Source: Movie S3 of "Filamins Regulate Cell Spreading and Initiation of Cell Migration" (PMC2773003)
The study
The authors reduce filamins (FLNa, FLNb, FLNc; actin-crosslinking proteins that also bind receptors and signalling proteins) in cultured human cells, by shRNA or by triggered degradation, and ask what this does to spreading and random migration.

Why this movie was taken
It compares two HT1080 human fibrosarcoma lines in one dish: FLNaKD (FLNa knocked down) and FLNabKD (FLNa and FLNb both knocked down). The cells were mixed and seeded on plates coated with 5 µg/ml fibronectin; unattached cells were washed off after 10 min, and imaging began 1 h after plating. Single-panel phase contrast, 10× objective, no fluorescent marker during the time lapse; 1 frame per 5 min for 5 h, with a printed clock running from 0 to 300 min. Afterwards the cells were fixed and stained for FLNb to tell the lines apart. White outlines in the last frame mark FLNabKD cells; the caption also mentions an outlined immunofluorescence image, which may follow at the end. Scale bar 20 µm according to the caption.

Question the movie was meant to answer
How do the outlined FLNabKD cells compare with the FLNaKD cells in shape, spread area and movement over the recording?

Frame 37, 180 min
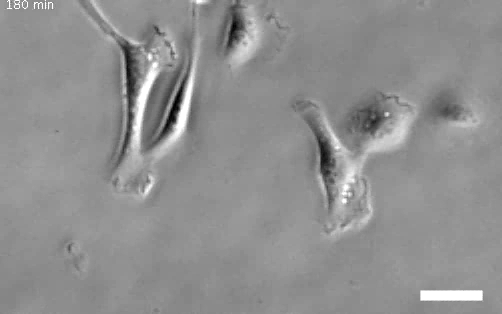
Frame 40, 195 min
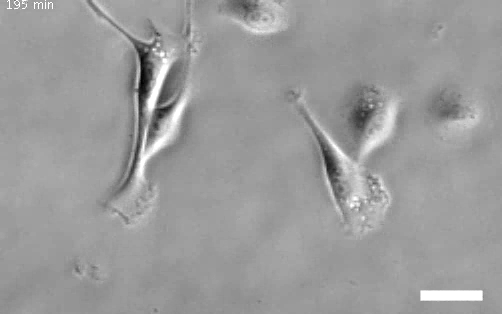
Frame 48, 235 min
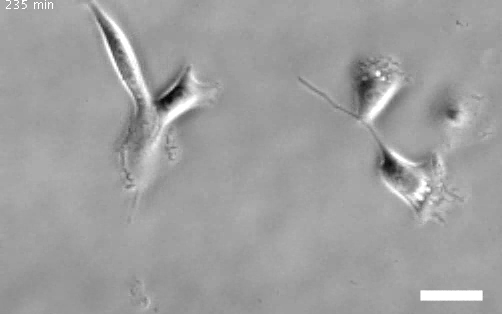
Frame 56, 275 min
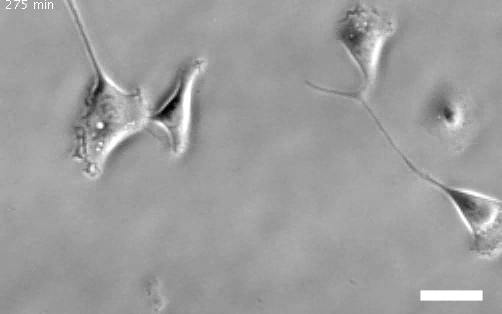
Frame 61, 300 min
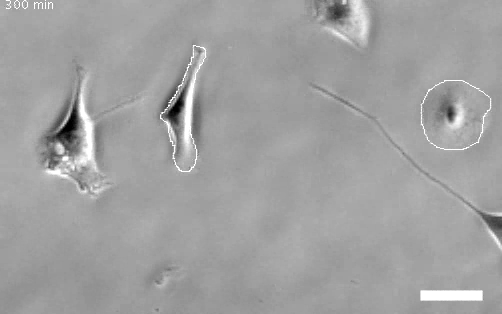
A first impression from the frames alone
A tail that used to release stops releasing once a neighbour attaches to it; the neighbour may be shielding the tail tip from load. Seen: the crescent cell released its rear twice (125-130 min and just after 150 min) before lasting contact with the paired cell. Once the paired cell's process joined the new rear (about 165-205 min), the tail tip stayed almost fixed until 300 min. Over that time the front ran out of the field and the thread became very long and kinked toward the neighbour. Inference: the side attachment may carry part of the cell's pulling force, so the tip adhesion sees less tension or a changed pulling angle and does not fail. If so, a passing neighbour would change rear release mechanically. The neighbour let go only at 295-300 min, too late to see whether the tip then gave way. Alternatives are a more adhesive patch under the tip, or a thin thread that simply transmits little force.

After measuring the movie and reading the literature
A passing cell pulls another's tail sideways
In one crawling cell, a neighbour stuck to the side of its long tail pulled the tail out of line, and the tail partly straightened when the neighbour let go; but this single event does not show whether the neighbour was what kept the tail's end attached.

A crawling cell must let go at the back. The first reader saw one FLNaKD cell release its rear, then keep a long tail once a neighbour attached, and proposed that the neighbour shielded the tail tip from load. Whether that kept the tip attached could not be tested: there is one such tail, and one frame after the neighbour left.

The basic picture holds. The cell shortened a rear point at 125-130 min, met its neighbour from about 160 min, and drew out a thread. From 225 to 295 min the tip crept 17 px while the cell body's base moved about 114 px; the background was steady. Two details are wrong. The later tail is not the rear that released: it began as a fresh ruffling protrusion after contact had begun, and its end moved about 30 px before thinning. So no tail was seen both before and after attachment.

The first reader missed what happened when the neighbour left, between 295 and 300 min. The kink recoiled 34 px toward the front cell and the tip segment lengthened from 48 to 73 px. A check that needs no hand-picked junction agrees: the thread's deviation from a straight line fell from 17-22 px to 10 px with its end-to-end distance unchanged. In this one event, then, the neighbour had been holding the thread out of line. A residual bend of about 20° suggests some contact with the dish. That tension at the tip was lower is inferred; a force balance could not decide it.

The evidence on persistence is divided. Against the idea, the tip was still attached in the frame after separation, and one tail with no side neighbour, on a wild-type cell in S2, lasted about 80 min. For it, the other three unattached tails found slid or released, among them the one known to be on a FLNaKD cell. These cells differ in genotype and in how far their tails were stretched, so four are too few to judge. Elsewhere in this movie two processes of another cell retracted with a neighbour attached or just parting.

The paper does not report this in the text examined or in Figures 2-6. Transfer of load from substrate adhesions to a cell contact, returning on separation, is established in neural crest cells, and recoil on separation in hemocytes. What remains new is one example on a thin tail. Following many side-attached tails for longer after release, with traction measured at the tip, would decide whether neighbours prolong them.

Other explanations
1. Persistent adhesive tail, neighbour incidental to persistence: about 50%. For: tip still attached at frame 61; S2 tail persists about 80 min with slow creep. Against: only 1 of 4 unattached tails did so; the S2 cell is wild type (not outlined) and its tail was thicker and much less stretched.
2. Different kind of rear (stretched second protrusion versus short retracting rear), overlapping with 1: well supported by its origin, and enough to explain the before/after contrast.
3. Thread too slack, or stuck along its length, to load the tip: about 20%. For: curved segments and residual bend. Against: 34 px recoil on separation.
4. More adhesive patch under the tip: not testable here.
5. Neighbour promotes release: weak, order unresolved. The left cell lost its upper tail and its contact with an outlined FLNabKD cell in the same interval (frames 57-58), and its lower process retracted at frames 46-48 while that cell was attached to it.
6. Drift or repeated frames: rejected for frames 45-61; only 61-64 are repeats.

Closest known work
PMC5988567 (opened), nearest: neural crest cells in contact have reduced traction near the contact, inferred tension across it, and a sudden rise in rear traction on separation. Same: a neighbour takes load otherwise borne by substrate adhesions, and load returns on separation. Differs: body-to-body collisions with measured traction; here a process on the side of a thin tail, with no force measurement. Left as new: only the geometry, in one example.
PMC4398973 (opened): fly hemocytes build tension across a contact and recoil when separated or cut. Differs: lamellae, not a tail.
PMC3808352 (abstract only): FLNa-null neutrophils have a uropod retraction defect; no neighbour involved, but filamin loss may affect tails here too.
PMC11900186 (abstract only): branched retraction fibres shaped by membrane tension; about migrasomes, not neighbours.

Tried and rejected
Force balance at the Y junction: too sensitive to the neighbour's direction. Phase-contrast depth along the thread as a marker of the old junction: noisy; FLNb was clearer. Automatic bend position: unstable at frame 60, so frames 59 and 61 and the deviation from a straight line are relied on. Absolute microns: printed bar and the paper's cell radius disagree about twofold. Seven searches for neighbour effects on tail release or side-pulled threads found no direct match, which is not proof of absence.

